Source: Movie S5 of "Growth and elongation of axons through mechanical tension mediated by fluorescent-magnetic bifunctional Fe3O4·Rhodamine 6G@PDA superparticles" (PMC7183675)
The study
The authors load neural cells with fluorescent, superparamagnetic particles (FMSPs: Fe3O4 and Rhodamine 6G cores with a polydopamine shell), apply an external magnet, and test whether the pulling force affects neurites and axons.

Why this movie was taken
It is the treatment group (FMSPs+, M+); other movies show particles alone, magnet alone and neither. Primary dorsal root ganglion neurons from 1-3 day old rats grow in a two-compartment microfluidic chamber: cell-body compartment on the left, distal-axon compartment on the right, joined by narrow microchannels about 150 µm long. Single panel: transmitted light (DIC) in grey; green is presumably FMSP fluorescence. The printed arrow gives the magnetic field direction (rightward). In the paper's matching figure, white circles mark growth cones; the dashed circles here presumably do the same. Methods state 2.5 min per recorded frame; no clock is printed, so the time per movie frame is not certain. Scale bar 50 µm.

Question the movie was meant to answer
How do axons and their growth cones behave over time, in direction and speed, when particle-treated neurons are kept in a magnetic field gradient?

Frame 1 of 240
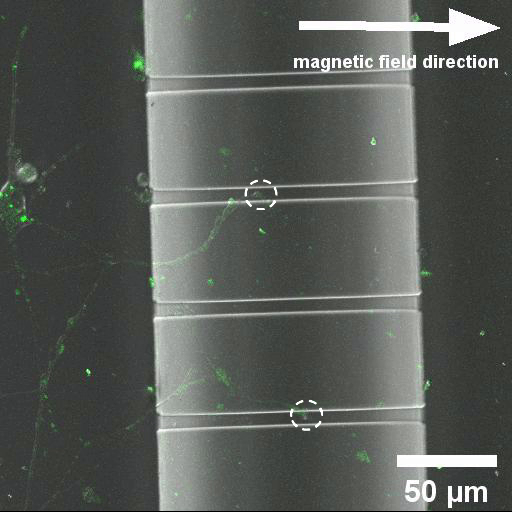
These sensory neurons from newborn rat dorsal root ganglia are regrowing axons from the cell-body compartment toward the distal-axon compartment. Each axon is led by a growth cone, where actin drives protrusion, adhesions grip the substrate and microtubules advance behind. From other work, tension on an axon can promote its elongation, and growth cones normally alternate between advance, pause and retraction. Here the neurons carry FMSPs, so a magnet pulling along the channels toward the distal side may add force to that system. The movie asks whether growth cones then advance faster or more persistently in that direction.

At the start, a cell-body cluster holds bright FMSP puncta, probably particles in endosomes or lysosomes, and fainter signal dots the neurites, so the load seems to reach into the processes. Other particles lie apart from any visible cell and may be free. The two circled growth cones are already roughly 55 and 75 µm past the entry side, about halfway across. The upper axon takes a curved path across the area between channels before joining one, perhaps by squeezing under the wall, so channel guidance is imperfect. One frame cannot show speed or any magnetic effect; channel walls could also direct growth.

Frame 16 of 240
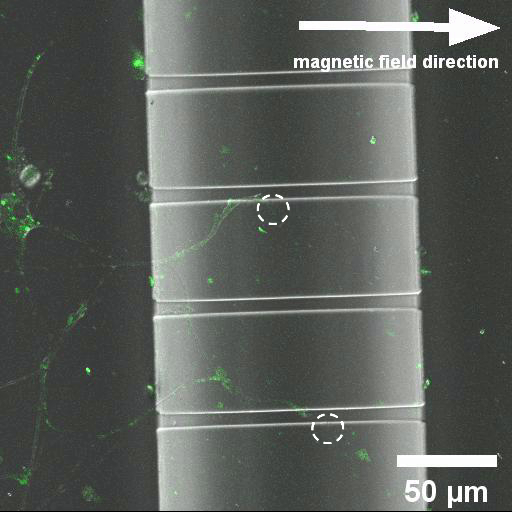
The two marked axons cannot yet be said to speed up: the circles advance about 6 µm (upper) and 11 µm (lower) distally, but they also slide sideways past the channels, and neither encloses a clear growth cone now. The circles glide at constant speed between set positions while the FMSP signal of the lower axon stays near its starting point, so they are interpolated and give only average rates. The upper axon lies along its channel wall, a fine segment visible just past the bend, which fits slow advance or a pause.

Elsewhere the neurites are active. On the bundle below the cell cluster, two particle-bearing swellings move roughly 7 and 13 µm toward the channels and close up on each other. They could be transported cargo, growth cones following older axons, or small migrating cells. The neurite above the cluster swings its tip distally, and the loaded cell body itself edges about 5 µm distally. Magnetic pull could contribute, but so could ordinary transport, adhesion and neurite tension.

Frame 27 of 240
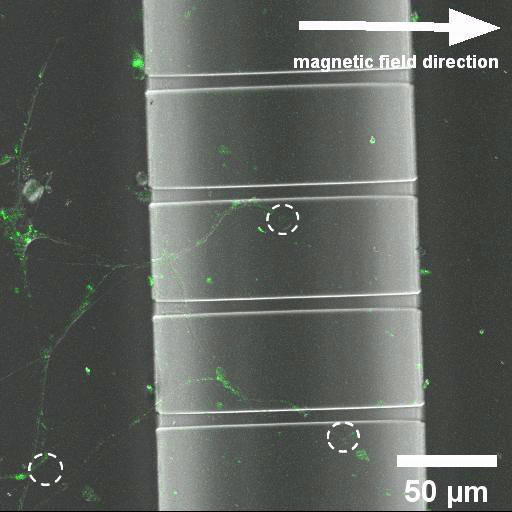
The neurites are straightening and shifting their FMSP load distally while their tips keep exploring. On the bundle below the cell cluster, the swelling moves roughly 11 µm further toward the channels and stretches out, with fine neurite now traceable ahead of it to the channel entrances. If each frame is 2.5 min, that is about 25 µm/h, far slower than fast vesicle transport, which favours a growth cone or migrating cell over a single cargo.

The upper axon's signal moves a few µm past its bend and curves away from the channel wall, and a faint rounded growth-cone edge now lies inside its marker, so that marker follows a real tip. The lower axon's branched swelling elongates along its path. A third marked tip, in the cell-body compartment, reaches the bundle from the proximal side with a bright FMSP swelling close behind and begins to cross it. Its marker first drifts back about 5 µm, but the tip itself edges about 5 µm distally throughout.

Isolated particles stay put, probably stuck to the substrate. Distal pull fits these shifts, but so does ordinary motility.

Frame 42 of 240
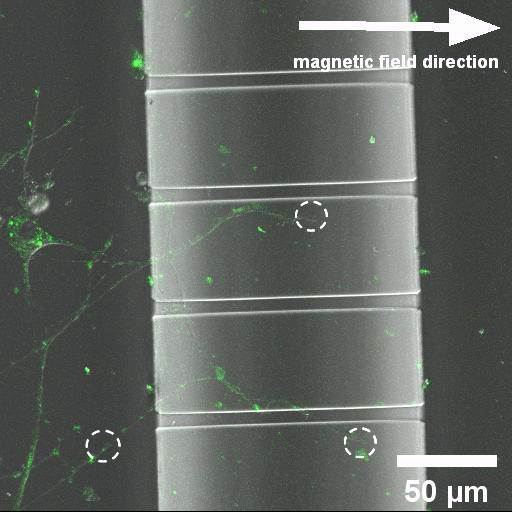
Several growth cones are now advancing while at least one other neurite withdraws. The upper axon has filled in to its marker, about 14 µm further on (some 23 µm/h at 2.5 min per frame), and curves away from the channel it had been touching. The third growth cone moves fastest: it crosses the bundle, meets the lower axon's proximal shaft near frame 36 and turns along it, its marker gaining about 29 µm distally (near 45 µm/h). Contact with that shaft probably gives it an adhesive track. An unmarked neurite grows about 28 µm obliquely distally above the cell cluster.

Not everything follows the magnet: the neurite it crosses shortens by over 20 µm, and the bundle's swelling sends its leading end off the bundle and across the loaded cell's leading process, mostly sideways to the field. That steering favours a growth cone or cell over simple cargo. The lower marker still lacks a clear growth cone.

The cluster's leading cell shows FMSP puncta around a clear nucleus, supporting uptake into endosomes or lysosomes. These speeds need no magnet: chick sensory axons extend at about 24 µm/h on average (PMC5544698).

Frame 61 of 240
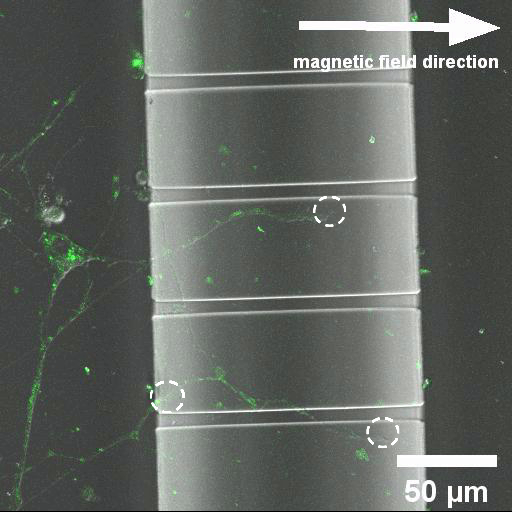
The axons keep lengthening distally, and the most heavily FMSP-loaded cell body is now moving the same way. That cell shifts nearly 20 µm (near 23 µm/h at 2.5 min per frame), and the round body beside it moves too. Its descending process meets the bundle, and the edge between its processes stays taut and concave, suggesting tension through linked cells. Magnetic pull on its large load could contribute, as could neurite tension or active migration.

The third growth cone travels about 40 µm (near 50 µm/h) along the lower axon's path and passes the channel-side wall, slowing slightly there. The upper marker advances only about 9 µm, half its earlier rate. A fine neurite now reaches toward the lower marker, easing my doubt that it tracks a real tip.

Heavy loads also move across the field. An elongated FMSP-rich swelling climbs the bundle toward the loaded cell by roughly 35 µm (about 45 µm/h), as a growth cone or migrating cell might. The growth cone or cell that left the bundle moves about 28 µm almost perpendicular to the field, so the magnet does not dictate every path.

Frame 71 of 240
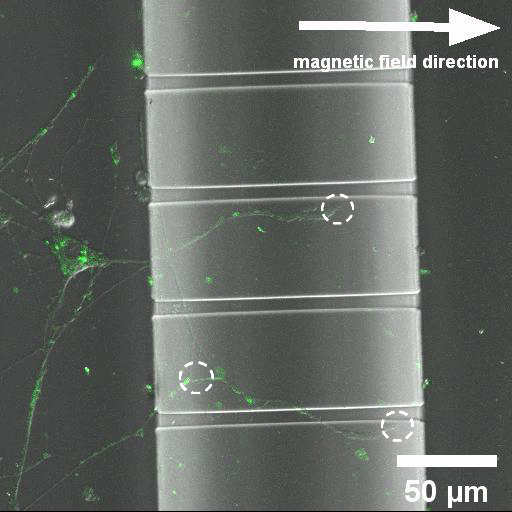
The third growth cone keeps its lead by extending along the lower axon, probably using that axon's membrane adhesion molecules as a track. It covers about 17 µm (near 40 µm/h at 2.5 min per frame), a little slower than before, and a bright FMSP swelling now travels just behind its tip. Here, unlike in the other two axons, much of the load sits where a distal pull could act on the leading end, although fasciculation alone could also explain the speed.

The lower axon advances about 8 µm, and its shaft is now traceable beyond the channel almost to its marker, so the marker does follow a real axon. The upper axon adds only about 4 µm.

The heavily loaded cell body moves another 6 µm distally. The shaft trailing the growth cone that left the bundle still crosses this cell's leading process, and the loop they form narrows as the cell body drifts toward it; whether they adhere is unclear. That growth cone itself gains about 13 µm, nearly straight across the field. Above the cluster, another neurite extends roughly 17 µm obliquely, more across the field than along it.

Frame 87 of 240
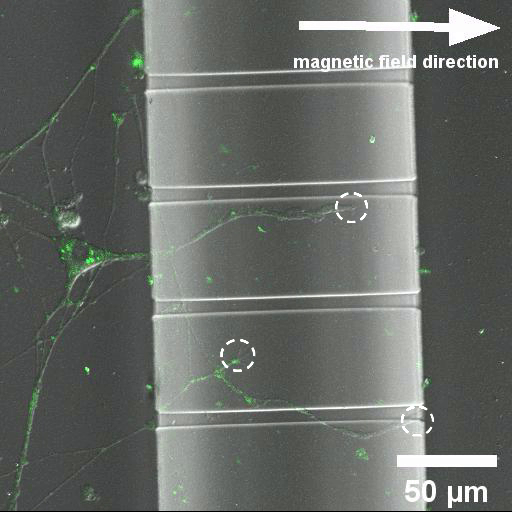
The third growth cone has left the axon it was following. It tracks the lower axon up to that axon's branched swelling, then strikes out obliquely onto open substrate, with an FMSP-bearing swelling just behind the new tip. It advances about 23 µm (near 35 µm/h at 2.5 min per frame), keeping most of its speed, so riding along another axon cannot fully explain its lead; distal pull remains possible.

The lower axon bends back into the channel and extends about 10 µm, bringing its tip to the exit. The upper axon gains about 7 µm. The loaded cell body moves only some 4 µm, while its leading process thickens and fills with FMSP signal, consistent with cytoplasm and particle-laden vesicles entering it. This process lines up with the upper axon and may be its base.

Above the cluster, one neurite races about 36 µm obliquely, and a FMSP-loaded, growth-cone-like swelling moves about 18 µm almost perpendicular to the field. Carrying particles therefore does not dictate direction.

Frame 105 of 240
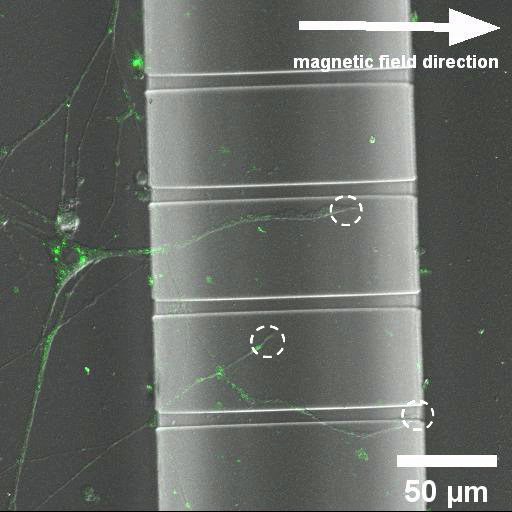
The growth cones have split into different behaviours: one advances while two pause, although the field direction is unchanged. The third growth cone extends steadily by about 16 µm (near 22 µm/h at 2.5 min per frame), with its FMSP swelling close behind and a straight shaft. It is slower than before, so off its axon track speed probably depends partly on adhesion. The lower axon's tip stays at the channel exit. The upper marker runs ahead and then falls back about 8 µm, but the fine tip itself shifts by only about 3 µm, so this is a pause rather than a retraction.

The FMSP-rich swelling on the bundle climbs again, roughly 25 µm toward the loaded cell, mostly across the field. The upper axon's wavy shaft becomes smoother, and the heavily loaded cell body slips back about 4 µm, reversing its distal drift. The neurites below it draw together into a tauter bundle, and the bundle above shifts proximally. Cytoskeletal contraction and zippering between neurites probably redistribute tension here, enough to outweigh any magnetic pull on that soma.

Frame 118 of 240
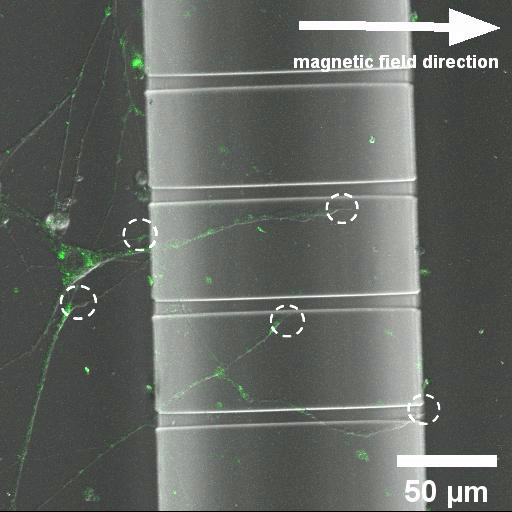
A new FMSP-bearing tip is growing out beside the loaded cell's leading process, where a short sprout first rose above it near frame 104. The tip leaves the process obliquely, then bends and runs distally alongside it; its marker covers about 12 µm toward the channels (near 24 µm/h at 2.5 min per frame). It may be a side branch of that process or a bundle neurite that crossed it. The longer neurite running across the field behind it is the shaft trailing the earlier growth cone, and stays in place. Magnetic pull could bias the new tip, but the neighbouring process runs the same way and may guide it by contact.

The FMSP-rich swelling on the bundle, also newly marked, climbs about 17 µm to where a fine neurite branches toward the channels. The branch point moves up with it, so a growth cone may be advancing, or the two neurites may be zippering together.

The third growth cone gains about 14 µm, as much sideways as distally. The lower axon begins to leave its channel, adding about 4 µm, and the upper one is essentially paused. The loaded cell body recovers about 3 µm distally while the round body beside it slips back about 5 µm, so the two are not rigidly coupled.

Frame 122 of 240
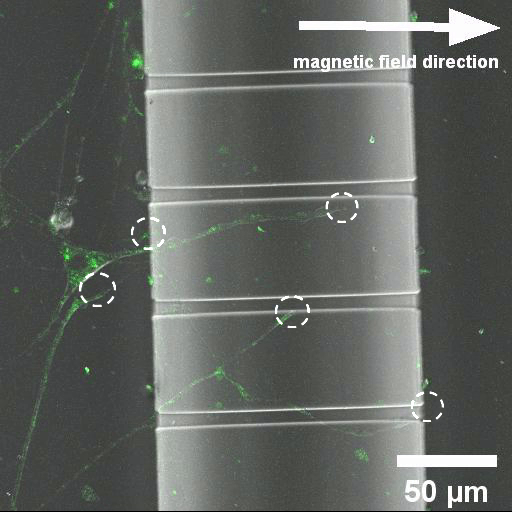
The FMSP-loaded tip on the bundle is now peeling away as a growth cone and turning toward the channels. Its swelling stretches forward along the fine neurite that already ran that way, and its marker moves about 11 µm obliquely distally (near 65-70 µm/h at 2.5 min per frame), the fastest short run so far. This favours an advancing growth cone over simple zippering. Magnetic pull could help it turn, but the older neurite is a ready adhesive track, and a run this brief says little about average speed.

The tip above the loaded cell's process gains about 4 µm and reaches the channel-side wall. The third growth cone adds about 5 µm, mostly across the field, and touches a channel edge, which may next steer it. The lower axon adds about 2 µm; the upper stays paused.

The loaded cell body and its round neighbour each shift 2-3 µm distally while isolated particles stay put, so their loose coupling persists. Shared neurite tension could move both.

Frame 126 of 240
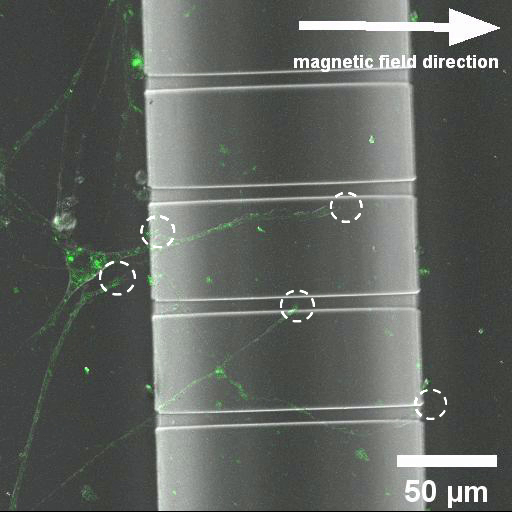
The growth cone leaving the bundle keeps up its burst and now leads an axon bent toward the channels. Its marker advances about another 11 µm obliquely distally (an average still near 65-70 µm/h at 2.5 min per frame), and the FMSP signal itself pushes forward along the fine neurite into the tip. The upper bundle bows distally behind it, so the cone is probably towing its shaft as well as adding length. Magnetic pull on the loaded tip would do this, but so would actomyosin traction on the older neurite.

The third growth cone crosses the channel edge it touched, adding about 4 µm, half of it across the field, so that edge has not yet steered it. The branched swelling behind stays fixed, so this tip advances without dragging its whole track along.

The tip above the loaded cell's process gains about 4-5 µm and passes the channel-side wall. The lower axon adds about 2 µm, and the upper marker creeps forward by about as much, perhaps ending its pause. The loaded cell body again shifts about 2 µm distally.

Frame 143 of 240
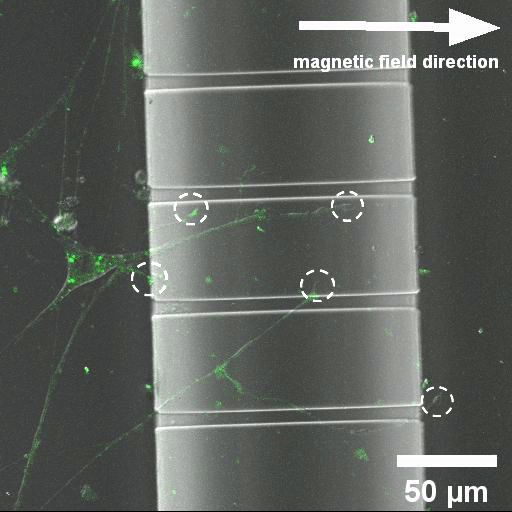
The growth cone from the bundle ends its burst as it reaches the heavily loaded cell's leading process. It first advances at about 45 µm/h, then drops to roughly 15-20 µm/h (2.5 min per frame) as its shaft swings against that process. Adhesion there probably holds the cone back. A faint extension then turns away toward the channel-side wall, but the FMSP spot inside its marker there is a particle already present, so it does not prove a loaded tip.

The growth cone above that process advances steadily, about 20 µm (near 29 µm/h), with a compact FMSP-bearing tip. It diverges from the neighbouring process and increasingly turns across the field, so neither contact guidance nor magnetic pull alone sets its path.

The third growth cone covers about 15 µm (near 21 µm/h), as much sideways as distally, and crosses the whole channel without being steered. The lower axon gains about 4 µm, its tip now visible in the distal compartment. The upper axon stays paused, so its earlier creep was not a restart.

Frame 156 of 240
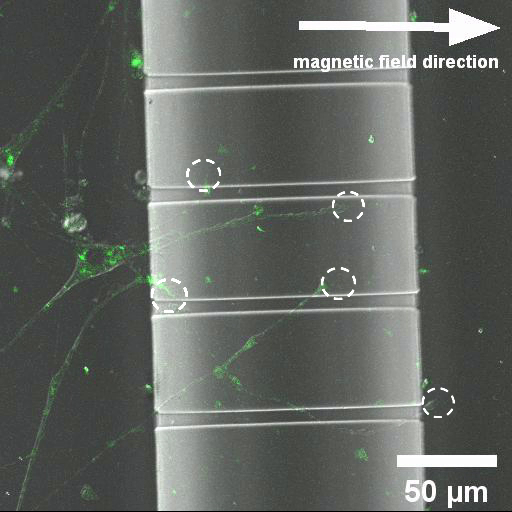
The growth cone from the bundle breaks free of the loaded cell's process and grows again. Its marker gains about 13 µm obliquely distally, slowly at first, then near 35 µm/h (2.5 min per frame). FMSP signal spreads from the channel-side wall into an elongated tip, and the shaft swings distally into a separate arc. Release of the adhesion I suspected fits.

The growth cone above turns almost fully across the field, covering about 18 µm and crossing a channel without entering it. Carrying FMSPs at its tip has not aligned it with the magnet.

The third growth cone does the reverse, straightening along the field for about 10 µm (near 19 µm/h). A FMSP-rich swelling leaves the branched swelling and moves up its shaft, perhaps a cargo bolus or a following growth cone. The two leading axons pause.

The loaded cell body and its round neighbour again drift together, about 5 µm distally. A fine neurite that tied the round neighbour to the oblique neurite above lets go at its upper end near frames 150-154 and its free end withdraws, so one tether on the pair is lost; whether that allowed the drift is unclear.

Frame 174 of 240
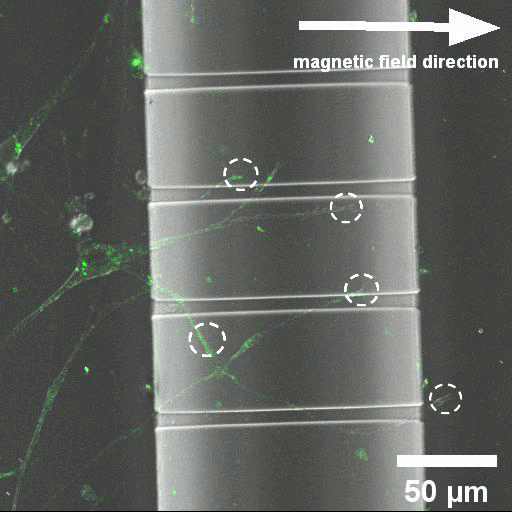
A second FMSP-loaded tip now splits from the upper axon. The swelling at its bend, which I took for load left behind, is better read as a following growth cone or a new branch: it stretches out, peels away over a trailing shaft and crosses the channel, moving about 17 µm, mostly across the field. The original tip stays paused.

The growth cone above turns the other way, from across the field to along it, and gains about 19 µm distally (near 25 µm/h at 2.5 min per frame). Two loaded tips this close together turning differently argues against the magnet alone steering them; local adhesion probably matters.

The growth cone from the bundle splays briefly, then turns and crosses its channel, covering about 29 µm (near 39 µm/h), more sideways than distally. Its elongated, FMSP-filled tip nears the lower axon's branched swelling, a possible adhesive target.

The third growth cone slows to about 16 µm/h, now running along a channel edge that may finally be guiding it. The lower axon gains about 4 µm in the distal compartment.

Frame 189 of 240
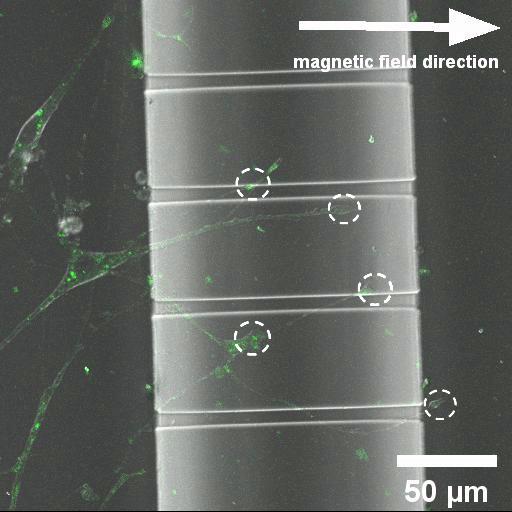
The growth cone from the bundle meets the lower axon's branched swelling, the suspected adhesive target, and turns distally along the third axon's shaft. It broadens at contact and its marker slows, then travels near 45 µm/h at 2.5 min per frame, about 23 µm distally overall. The existing axon probably supplies an adhesive track, though magnetic pull on this heavily loaded cone could favour the distal choice. The FMSP swelling once on that shaft is now indistinguishable from the cone.

Other tips lose pace. The third growth cone slows to about 11 µm/h along its channel edge. The growth cone from above the loaded cell's process gains only some 8 µm, compacting at the channel edge just where the shaft of the upper axon's second tip crosses; that tip first extends a few µm further, then begins to draw back. The lower axon pulls back 3-4 µm in the distal compartment.

The loaded cell body slips some 6 µm proximally, its neighbour about 5 µm, so cell-generated tension probably outweighs magnetic pull here. Nearby, a spindle-shaped FMSP-bearing cell with a clear oval nucleus glides into view along the oblique neurite above the cluster, as a Schwann cell might.

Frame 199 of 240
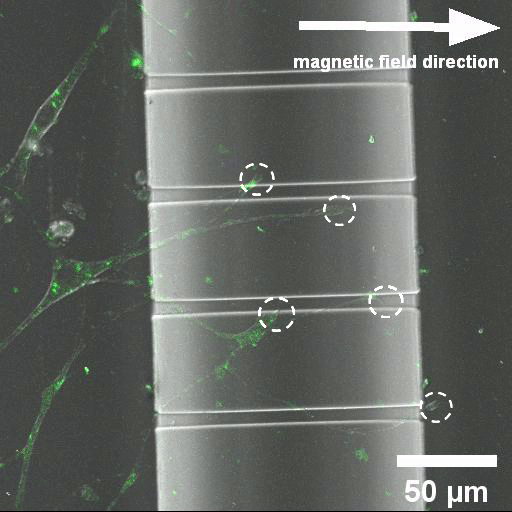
The growth cone from the bundle now follows the third axon's shaft, peeling off the lower axon's branched swelling and advancing steadily by about 17 µm (near 41 µm/h at 2.5 min per frame). It moves as much across the field as along it, so the axon track probably sets its direction. Its FMSP-filled bulk follows and its shaft bows behind. That broad, tapering body could also be a migrating Schwann cell, though no nucleus is visible in it.

Against the field, the loaded second tip of the upper axon shrinks back about 13 µm along its own shaft, onto the compact spot at the channel edge where the growth cone from above the loaded cell's process had stopped. The marker there still creeps forward, so marker motion alone hides this withdrawal and no longer clearly follows one tip.

The spindle-shaped cell keeps moving along its neurite by about 12 µm (near 28 µm/h), obliquely to the field. The third growth cone turns off its edge into the channel, near 20 µm/h, while the upper and lower axons each lose about 2 µm. The loaded cell body slips another 7 µm or so proximally, its neighbour about 4-5 µm, and a fine second process stands apart from the main one, as if pulled taut.

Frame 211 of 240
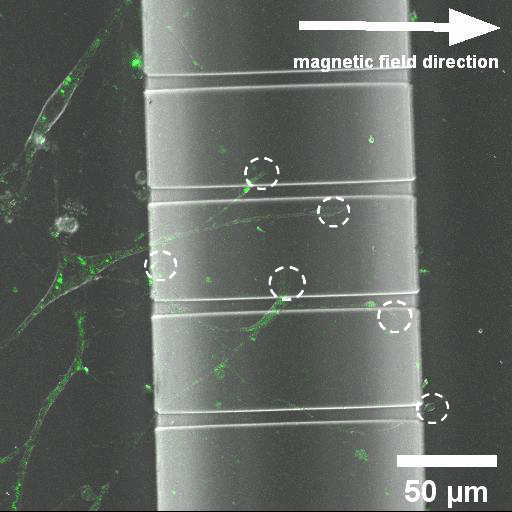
The loaded growth cone from the bundle leaves the third axon's shaft and crosses the channel. It covers about 16 µm (near 33 µm/h at 2.5 min per frame), almost perpendicular to the field. Its FMSP-filled body narrows and is drawn forward while the bowed shaft flattens, suggesting strong traction at the front.

Below the loaded cell body, another FMSP-rich leading end climbs some 30 µm, also mostly across the field, apparently along the fine neurite already there. Heavy loading still does not impose direction.

That cell's fine second process, which I read as pulled taut, may instead be growing: its new marker reaches the channel-side wall and moves about 16 µm, although particles there obscure the tip. The soma and its neighbour recover about 2-3 µm distally. The spindle-shaped cell creeps on about 6 µm along its neurite.

The third growth cone crosses its channel, gaining about 9 µm, mostly sideways. The upper and lower axons lose another 2-3 µm, and the upper tip is now a blunt, FMSP-filled bulb. Particles collecting in a withdrawing tip show that a loaded end is not necessarily an advancing one.

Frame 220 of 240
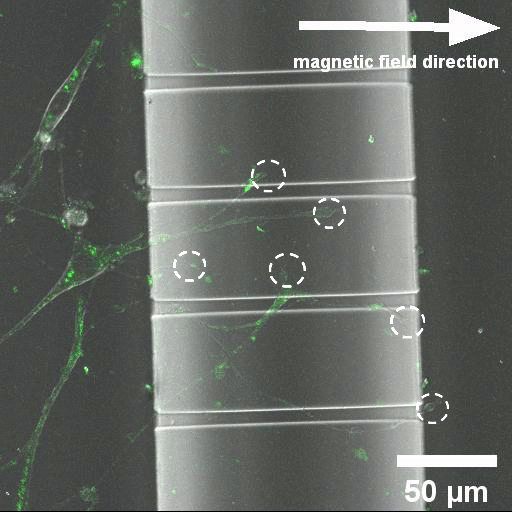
The fine second process is now clearly growing, not just pulled taut. Its FMSP-bearing tip leaves the stationary particles at the channel-side wall and advances steadily by about 14 µm (near 38 µm/h at 2.5 min per frame), almost straight along the field. Magnetic pull on the loaded tip could help, but the soma and its round neighbour also shift about 5 µm distally, mostly late, so growth-cone traction or tension from connected neurites may contribute.

The growth cone from the bundle slows to about 16 µm/h, still across the field. Its FMSP-rich body splays along the channel edge, as if adhesion there holds it. The third growth cone, clear of its channel, turns obliquely distally and gains about 7 µm. The upper axon loses another 2 µm, its tip still a loaded bulb; the lower holds.

Below the soma, the loaded leading end climbs about 5 µm and its kinked shaft begins to straighten, pulling away from a bright particle that has sat on the substrate since the start. That particle, fully exposed to the field, has not moved.

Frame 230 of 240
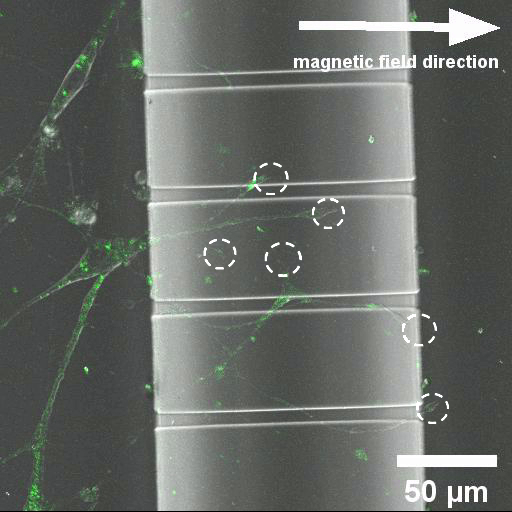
The heavily loaded cell body makes a clear distal shift, about 7-8 µm, and is approaching the channel-side wall while nearby stuck particles stay put. The FMSP-rich leading end below it climbs about 15 µm, reaches its underside near mid-interval, and its shaft straightens. Contact alone cannot explain the shift, which began earlier. The round neighbour follows by about 4-5 µm, mostly late, as if drawn along. Magnetic pull on the soma's load is possible, but its earlier proximal slips under the same field suggest that the balance of neurite tension matters.

A broad, heavily loaded body now climbs into view along the same bundle, behind that leading end, which may therefore be the front of a migrating cell rather than an axon. The spindle-shaped cell above speeds up, gliding about 12 µm (near 28 µm/h) obliquely distally with its nucleus in view.

The fine second process remains fastest, its marker moving about 16 µm (near 40 µm/h at 2.5 min per frame) obliquely distally, although its FMSP signal fades. The third growth cone gains about 7 µm and reaches the distal wall. The growth cone from the bundle adds only about 6 µm, across the field and slightly backward. The upper and lower axons stay paused.

